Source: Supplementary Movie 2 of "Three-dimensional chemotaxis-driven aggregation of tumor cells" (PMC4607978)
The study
The authors embed human cancer cell lines in a three-dimensional basement-membrane gel (growth-factor-reduced Matrigel), image them for days to weeks, and measure growth, movement and the number and size of objects at different seeding densities, comparing the data with theoretical models.

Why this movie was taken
It is the assay of PC3 cells, a human prostate carcinoma line with high metastatic potential, started from a single-cell suspension. Cells were detached from standard plates, mixed into Matrigel as mostly single cells and covered with medium containing 10% serum, replaced daily. No drug or genetic treatment is described. Imaging is transmitted bright-field, with no fluorescent marker; cells and dense material look dark on a grey background, and objects at other depths are out of focus. The picture appears to be a 2 × 2 mosaic of fields, with visible seams; this layout is not explained. The printed clock is in days, from 00 to 24, with 25 frames, about one per day. Scale bar 1 mm. The seeding density of this movie is not stated.

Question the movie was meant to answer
How do PC3 cells seeded singly in a three-dimensional gel behave over several weeks, in number, size, shape and position?

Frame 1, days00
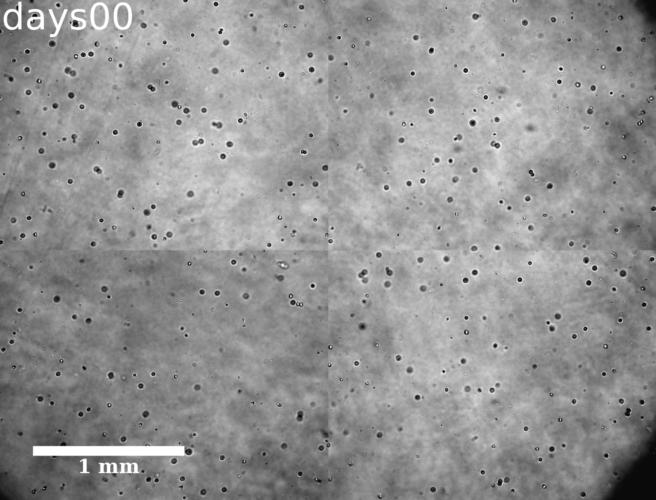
These PC3 cells are prostate carcinoma cells that have just lost their contacts with the culture plate and with each other, and each now sits alone in a laminin- and collagen IV-rich gel. In other work such cells bind this matrix through integrins, which supports survival and lets them spread or crawl by actin-driven protrusion and, in part, matrix proteolysis. PC3 cells lack androgen receptor signalling and p53, so serum and matrix cues can sustain division without androgen. A single cell can therefore become a multicellular object in two ways: its daughters stay together as a clone, or cells migrate, meet and adhere. Weeks of imaging can help separate these, because clonal growth enlarges objects without reducing their number, whereas merging makes them fewer and larger.

At day 0 the population is in its starting state. A few hundred compact, round cells lie scattered at several depths, typically one to two hundred micrometres from a neighbour, with no visible protrusions. Rounding is expected just after detachment, before adhesions to the gel form. Some touching pairs could be incompletely separated cells, recent divisions or cells overlapping in depth, and the smallest specks are probably debris or dying cells. Nothing yet shows growth, movement or preferred positions.

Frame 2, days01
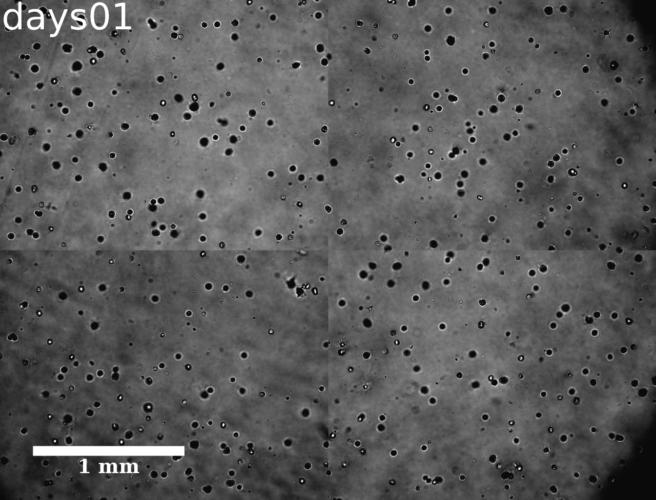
One day in, the PC3 cells are still mostly separate and rounded, with no clear spreading or long protrusions. Many recognisable groups keep their spacing apart from a shared offset of tens of micrometres, which fits a shift of the gel or stage better than active crawling. At this stage the cells are probably rebuilding adhesions and re-entering the cell cycle.

Touching pairs and short rows seem more common, and some cells look larger. With a doubling time in culture of roughly a day or slightly more, some pairs could be first-division daughters; short movements into contact or overlap in depth would look the same. The altered focus and contrast also make more cells visible and darken them, so neither growth nor a rise in number is established. One irregular clump near the centre of the culture, flanked by refractile bodies, may be early aggregation around debris. Small refractile bodies elsewhere could be dying cells. Widespread merging has not begun.

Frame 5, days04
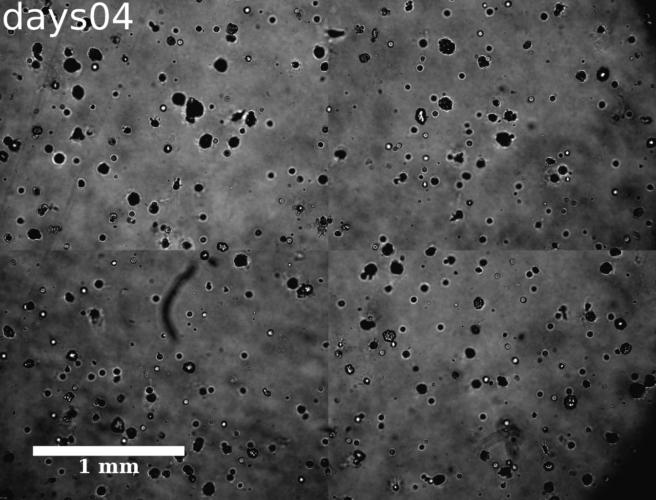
The PC3 population has split into cells that proliferate and cells that stay small. Scattered founders have become dark, lobed, multicellular clusters, the largest over 100 µm across, while many neighbours are still compact round bodies, probably arrested or slow to re-enter the cycle. Enlargement is slight by day 2, obvious by day 3 and continues on day 4. Growing clusters largely keep their place among unchanged neighbours, which favours daughters adhering within a clone over long-range gathering.

Local merging also contributes: a close trio present on day 1 is now largely one lobed mass with a rounded neighbour touching it. Contact there could come from expansion alone or from short crawling. Some clusters are smooth and compact, others granular with refractile spots, suggesting looser cohesion or dying cells. A few have ragged, elongated outlines, possibly from protrusive cells, but sustained migration is not shown. The central clump now resolves into a rounded body beside a granular cluster, so it was probably more than debris.

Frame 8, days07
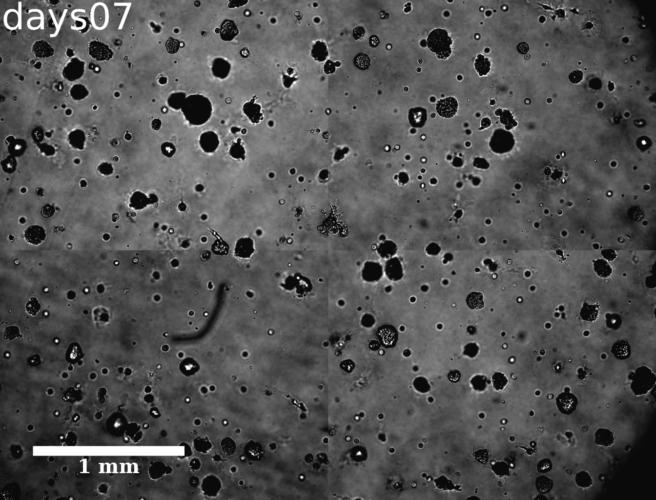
The PC3 population is now building larger objects by two routes, proliferation within clusters and joining of neighbours. The largest lobed mass has rounded to roughly 200 µm. Many others enlarge in place, so division probably still supplies most of the growth, and rounding suggests that cell-cell adhesion and contractility pull lobes together.

Merging is now clearer. One pair closes its gap between days 5 and 6 and is joined by day 7; elsewhere, a small body touches a cluster on day 6 and has become indistinguishable from it on day 7.

Motility, unresolved on day 4, now has stronger support. An elongated body separates from a cluster by day 6, and a ragged body about 200 µm farther on at day 7 is probably the same one, with faint tracks suggesting disturbed matrix. So contact need not be permanent. Spindle-shaped cells and a spike on one granular cluster also suggest invasion. Many small round cells stay unchanged. Bright centres could be lumens, dead cores or lensing.

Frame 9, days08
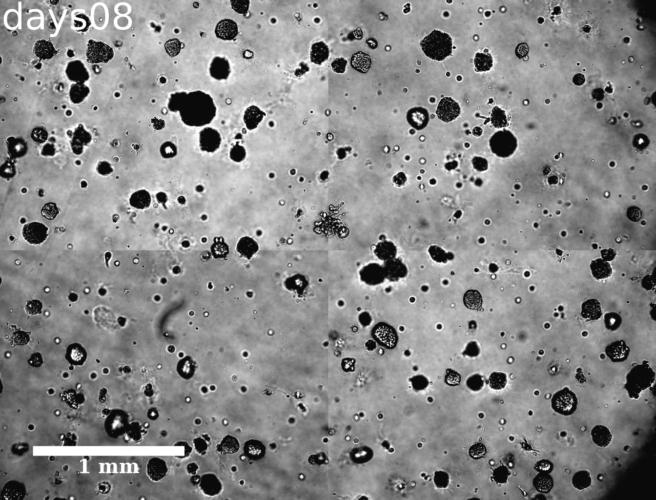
The PC3 clusters are consolidating: neighbours that touched are becoming single masses. The largest mass and its satellite now share a broader junction, and three bodies separated by narrow gaps on day 7 are in contact. Each of the three stays near its earlier place, so enlargement could have closed the gaps, with adhesion then holding them. Several knobbly clusters have become rounder and smoother, consistent with adhesion and cortical tension pulling lobes in. In other work PC3 contacts in this gel carry mainly N-cadherin, and the cells lack α-catenin, so cohesion may be weakly anchored to actin (PMC3554680).

Cells also keep moving and leaving. A lobe attached to one cluster on day 7 is apparently now a separate body with a tail, roughly 60 µm farther off, while the parent has rounded up. The wandering ragged body is probably the one now about 100 µm nearer a group of clusters. The spike on the granular cluster is gone, with two refractile bulges in its place, so that protrusion was transient and had not become an invasive strand.

The central clump seen since day 1 has drawn together into one compact body with a bright centre. A second clump just above it, assembling since about day 4, stays loose, branched and refractile, perhaps from poor cohesion or dying cells. Many small round cells remain unchanged.

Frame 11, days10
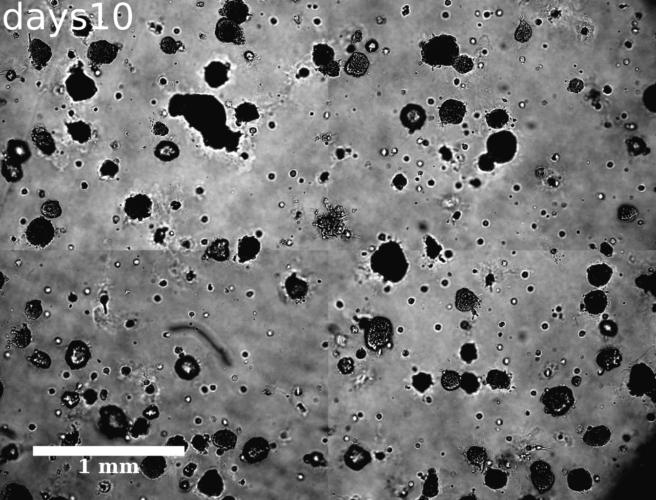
The PC3 clusters are now coalescing widely, and whole clusters appear to travel to meet each other. A mid-sized cluster about 150 µm from a much larger one reaches it by day 9 and stays attached on day 10. It shifts roughly 100 µm while nearby small cells hold position, so growth alone cannot have closed that gap. Probably protrusive cells at its edge pull the adherent group through the matrix.

Contact then leads to fusion. The largest mass absorbs its satellite and another neighbour, becoming an irregular body about 600 µm long. The trio becomes one lobed mass by day 9 and a smooth, rounded one by day 10, and a touching pair merges similarly. This liquid-like rounding implies that cells rearrange within the aggregate under adhesion and cortical tension.

Many clusters now have ragged edges and disturbed-looking surroundings, suggesting matrix traction or proteolysis. The tailed body has probably continued about 200 µm away from its parent. Many small round cells remain unchanged, so motility and growth are confined to part of the population.

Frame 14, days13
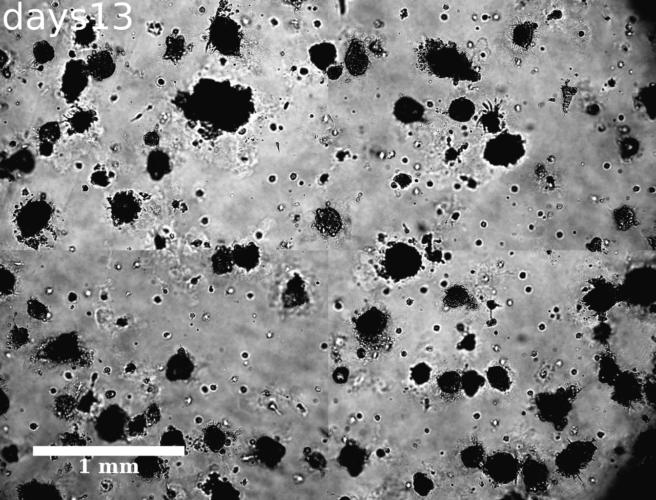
The PC3 clusters are fusing and, at the same time, becoming more invasive at their edges. The largest mass takes in its right-hand neighbour by day 11 and the cluster above it by day 12, then shortens from about 600 µm to a compact body roughly 500 µm long and 320 µm wide. Similar pairs fuse elsewhere, so cell-cell adhesion and contractility still pull lobes together.

The new feature is at the surface. Short spikes show on one end of the largest mass by day 11, spikes and a granular fringe surround many clusters by day 12, and one cluster puts out finger-like extensions by day 13. Spindle-shaped cells now lie in the gel near the largest mass, perhaps escaped from it. Surface cells are probably gripping and remodelling matrix through integrins and proteases, though shedding of dying cells could add to the fringe.

The second, loose central clump has tightened into a rounded cluster, so its looseness was reversible and not simply death. Several bright centres have darkened. This does not settle whether they were lumens: other work found hollow PC3 spheroids in Matrigel (PMC2364090), but thicker cell layers or a focus change could hide a cavity or remove a lensing effect. Many small cells remain unchanged.

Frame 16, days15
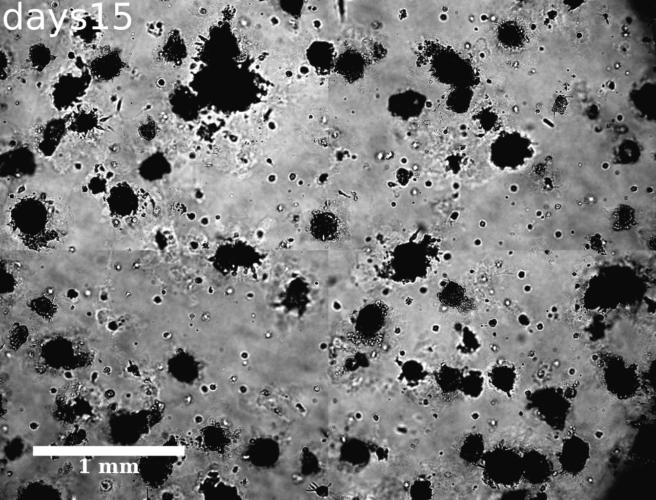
The PC3 clusters are drawing neighbours in across the gel, and protrusion seems to come before fusion. On day 14 the largest mass and the cluster above it both bristle with spikes while still separate. By day 15 their gap of roughly 100 µm has closed, leaving a lobed body about 650 µm across. Doubling takes about a day or more, so division alone is unlikely to bridge that distance. Leading cells may pull on shared matrix, or cells from the two sides may meet and contract. In other tumour lines in Matrigel, protruding cells from facing aggregates join into a cable that shortens and pulls the smaller aggregate in (PMC4366230). No such cable is caught here at daily sampling.

Protrusions are also short-lived. A merging pair puts out thick fingers on day 14 but is a compact oval with shorter spikes a day later, and the fingered cluster noted on day 13 has largely retracted. Other pairs fuse too, yet one touching pair, linked on day 14, is apart on day 15, so contact does not guarantee fusion. Spindle-shaped cells lie just beyond a spiky cluster, consistent with individual escape. Many small round cells remain unchanged.

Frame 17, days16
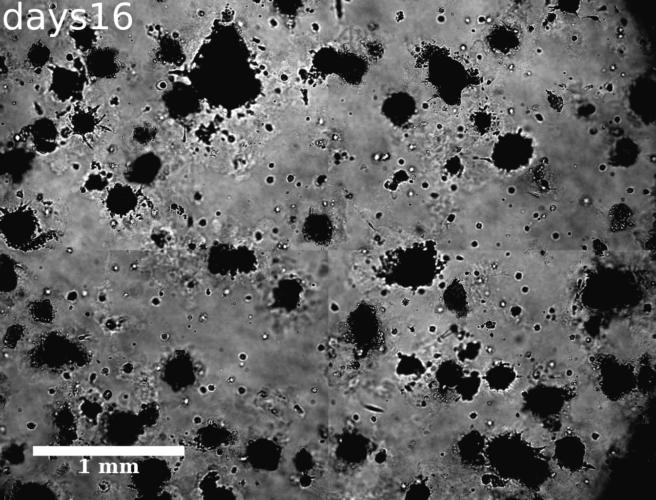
The PC3 clusters continue to coalesce, and recently joined masses are tightening into more compact bodies. The largest mass loses its notches and becomes a smoother teardrop, as expected if adhesion and cortical contractility rearrange its cells; one satellite is still joined only by a narrow junction. Two adjacent clusters near the lower edge become a single elongated body, bristling with spikes, and two other close pairs merge. Fusion speed varies, because a touching pair in the lower right group keeps its cleft.

Protrusion changes just as quickly. One small cluster, which bore a few spikes mainly on one side on day 15, is now star-shaped, with radial spikes tens of micrometres long, probably invading cells gripping matrix. Another ragged cluster withdraws most of its fingers. Near the left edge, a large cluster shifts by nearly 100 µm while its ragged fringe stays roughly in place and many nearby small cells hold position. This supports collective movement, with trailing cells or altered matrix perhaps left behind. Many small round cells remain unchanged.

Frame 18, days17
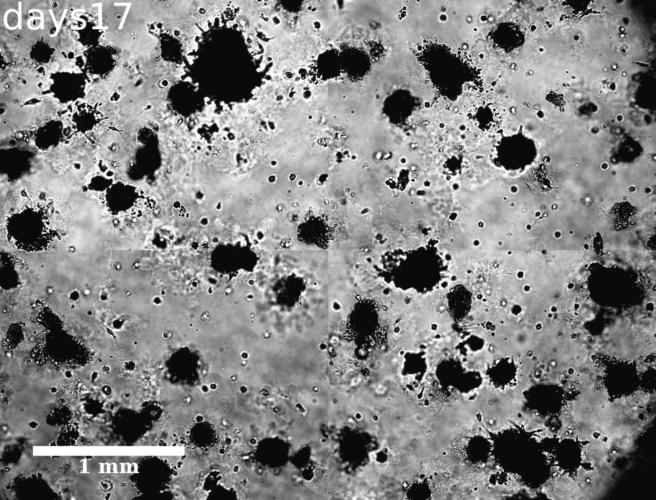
The PC3 clusters go on fusing, but their junctions can weaken as well as strengthen. The touching pair in the lower right group, whose cleft persisted on day 16, is now one bean-shaped body, so fusion there was slow rather than blocked. Two clusters left of centre become a single elongated mass, and a small cluster joins a ragged one near the left edge. In contrast, the dumbbell-shaped pair beside the largest mass has a deeper cleft, as if each half had rounded up again.

Protrusion is again intense where clusters face each other. The elongated mass at the lower edge extends longer spikes and is now bridged to its neighbour, probably by leading cells. A nearby smooth cluster turns spiky. The star-shaped cluster appears to release cells: two spindle-shaped bodies now lie in line with spikes that reached out from it on day 16, with a gap behind them. The largest mass bristles even as its pointed end retracts, so rounding and edge invasion coexist.

The shifted left-edge cluster has recovered about 50 µm toward its fringe, mostly sideways, but remains roughly 80 µm from its day 15 place. Its travel was therefore uneven rather than cancelled. Many small round cells remain unchanged.

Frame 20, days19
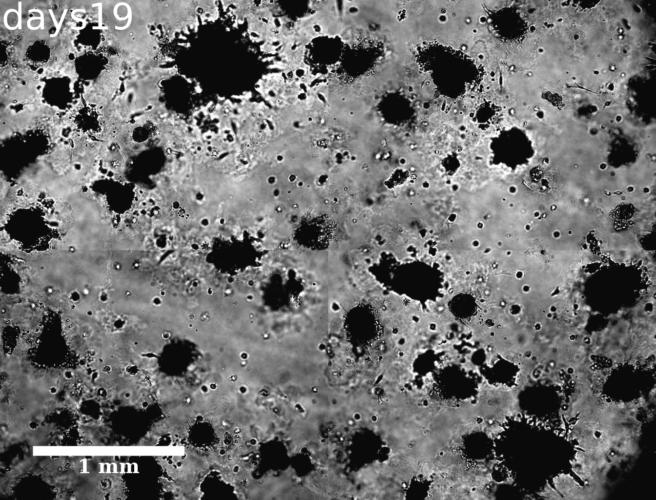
The PC3 clusters are now fusing and invading at once, and the largest masses do both most strongly. At the lower edge, the spike-bridged clusters join by day 18 and form a compact body about 500 µm wide by day 19. The merged surface still bristles with long spikes, so fusion does not switch off invasion. The largest mass has probably absorbed the small cluster beside its upper left flank, and spikes now radiate over much of its edge. More spindle-shaped cells lie in the nearby gel, consistent with individual escape, although resident cells elongating there would look similar.

Protrusion also remains exploratory. A cluster left of centre extends two arms, one about 200 µm long, on day 18, but has only short knobs by day 19; no partner was captured. Several other pairs merge, including two on the left, yet a lobe separates from one elongated mass and the upper pair's junction narrows. Cohesion therefore competes with traction. Many small round cells remain unchanged.

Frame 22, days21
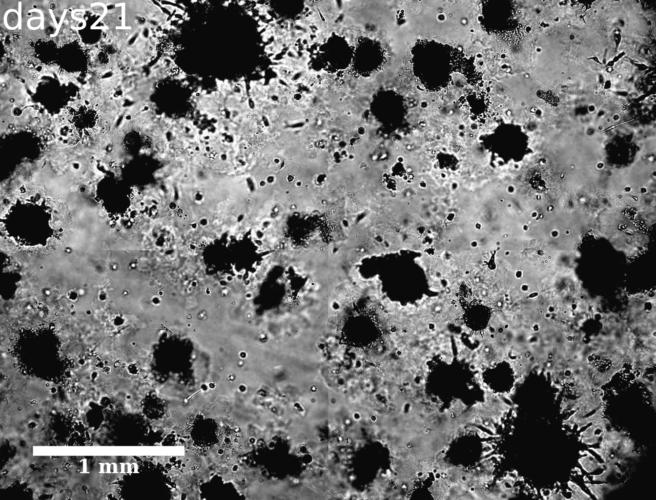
The PC3 masses keep coalescing while shedding invasive cells. In the lower right, the large mass contacts the cluster above it by day 20, and by day 21 they form one tapered body roughly 800 µm long. Spindle-shaped cells, aligned radially, surround it, some apparently detached. Probably leaders pull outward while cells behind them stay cohesive. Nearby, two lobed clusters fuse by day 20 and round up, while their touching neighbour ends up apart.

Junctions also fail elsewhere. The upper pair has separated into two rounded clusters. The largest mass shifts away from its lower left satellite, and the mass near the right edge leaves its own behind while meeting another cluster, so movement can overcome adhesion. One cleft left of centre opens on day 20 and closes again.

A star-shaped body among unchanged round cells is probably the same one seen about 200 µm away a day earlier, indicating fast individual or small-group migration. Branched, elongated cells also appear at upper right.

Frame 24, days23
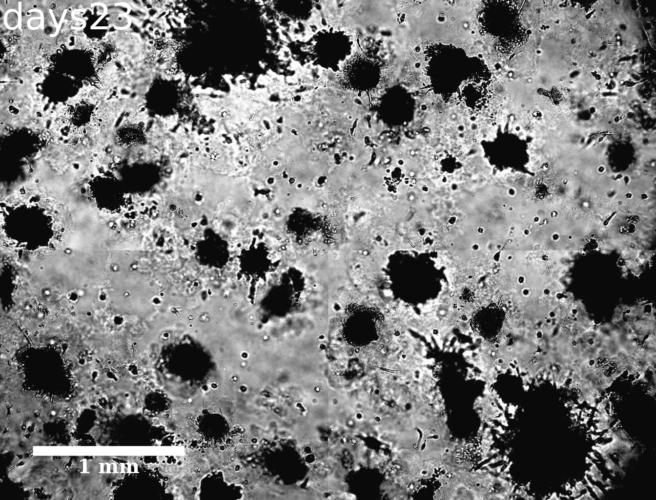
The PC3 clusters are still trading contacts: one moves away from the spikes of the largest lower-right mass and joins a smaller partner instead. The round cluster shifts about 150 µm by day 22, while nearby small cells hold position. By day 23 it has joined the lobed cluster, which bristled with spikes on day 22, into a body about 600 µm long. Traction by the spiky partner, perhaps through shared matrix, could explain this, but no bridge between them is caught, and the movie does not show why it went that way. Spikes persist at the far end, suggesting that edge is still invading. The large mass meanwhile makes contact with another neighbour, a cluster about 200 µm across.

Elsewhere, the central hooked cluster retracts its arm and rounds up, while a two-lobed body left of centre splits by day 22 into separate clusters, one star-shaped. Two upper left clusters come together.

The motile single body moves under 100 µm, now trailing or extending a long thin process, then nearly stops, so migration is intermittent. Many small cells remain unchanged.

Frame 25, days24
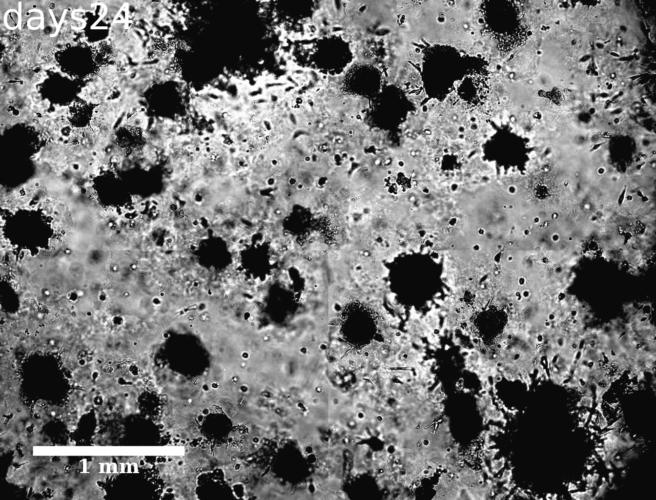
The PC3 population ends the movie still exchanging cells and contacts, with no settled arrangement. Right of the largest upper mass, two round clusters linked by a thin process on day 23 are pressed together by day 24. The lower one has moved only slightly, so a cellular bridge may have helped pull them together before fusion.

Other contacts loosen. The two upper left clusters have parted, and the body that was about 600 µm long on day 23 has stretched to over 700 µm, with narrow necks between a ragged upper part and compact lower lobes. It is still continuous, so its halves may be pulling apart or simply not yet fused. The large cluster above it has grown thick protrusions toward this ragged end, as seen before earlier mergers.

More spindle-shaped cells lie below the largest upper mass, probably escaped invaders, although focus may reveal some. One star-shaped cluster has withdrawn its long arm. Many small round cells remain, so few large, invasive masses coexist with apparently quiescent cells.

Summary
PC3 cells in this gel build a population of large, invasive masses through division, adhesion and movement. At day 0 a few hundred rounded single cells lie scattered. By days 3–4 some have grown in place into lobed clusters, while many neighbours stay small. Division probably supplies most early growth, with only local merging until about day 7. From days 9–10 whole clusters shift by 100 µm or more and coalesce, and fused bodies round up within days, as expected if cells rearrange under adhesion and cortical tension. Division probably continues, because the total area covered by clusters roughly doubles again between days 10 and 24, although spreading and flattening could add to it. From days 11–13 surface cells put out spikes, probably gripping and remodelling matrix. By day 15 one mass spans about 650 µm; by day 19 the largest masses fuse and invade together, with spindle-shaped cells in the nearby gel. Adhesion and traction compete throughout: fingers retract, clefts reopen and some pairs separate. At day 24 large masses coexist with small, apparently quiescent cells, and no stable arrangement has been reached.

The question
The movie answers most of this. Size and shape are clear: single round cells (day 0) become clusters up to about 200 µm (day 7), then irregular or spiky masses, the largest roughly 800 µm by day 24. Position is fairly clear: many small cells hold their places while clusters travel and merge (days 8–10, 13–15, 21–23), so aggregation adds to clonal growth. Number changes in two phases. Clusters wider than 100 µm rise from about 10 on day 4 to roughly 50–65 by day 10 as clones grow, stay near 55 to day 16, then fall to about 40 by day 24 as mergers outpace newcomers. Those wider than 200 µm rise from one or two on day 7 to about 30. Small round bodies halve from about 280 to 140 between days 1 and 8, then hold steady. These counts are approximate, because focus, overlap in depth and contrast affect them, and total cell number cannot be read. Daily frames miss intermediate steps, cell identity is inferred, and one unstated density cannot show density dependence. In the same assay, DU145 and LNCaP clusters stay mostly rounded and without long spikes to day 16, so this spiky invasion is not a general effect of the gel.

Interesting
First, many small round cells persist from day 4 to day 24 beside growing clusters. They could be quiescent, senescent or dead. I am confident they persist, but not of their state. In other work single PC3 cells in Matrigel also moved less than clusters (PMC3554680), so lack of neighbours may matter. Viability dyes, EdU, p27 or senescence staining, and regrowth after isolation would test this.

Second, spikes often precede fusion between facing clusters (days 14–15, 17–19, 22–23). Clusters may sense each other through matrix tension or secreted factors, or protruding cells may meet by chance and contract, as cables between aggregates do in other tumour lines (PMC4366230). Confidence is moderate to low, because spikes also appear without fusion. Hourly imaging, matrix-embedded beads, contractility or protease inhibitors, and comparison with random pairs would help.

Third, cohesion is reversible: pairs part on days 15 and 21, and a body joined on day 23 shows narrow necks on day 24. PC3 cells rely mainly on N-cadherin and lack α-catenin (PMC3554680), so junctions may be weak relative to traction. I am fairly sure of the clearest separations, less so of the necks, since overlap in depth can mimic fusion. Confocal imaging of two differently labelled PC3 populations, with N-cadherin knockdown or α-catenin restored, would separate true mixing from contact.

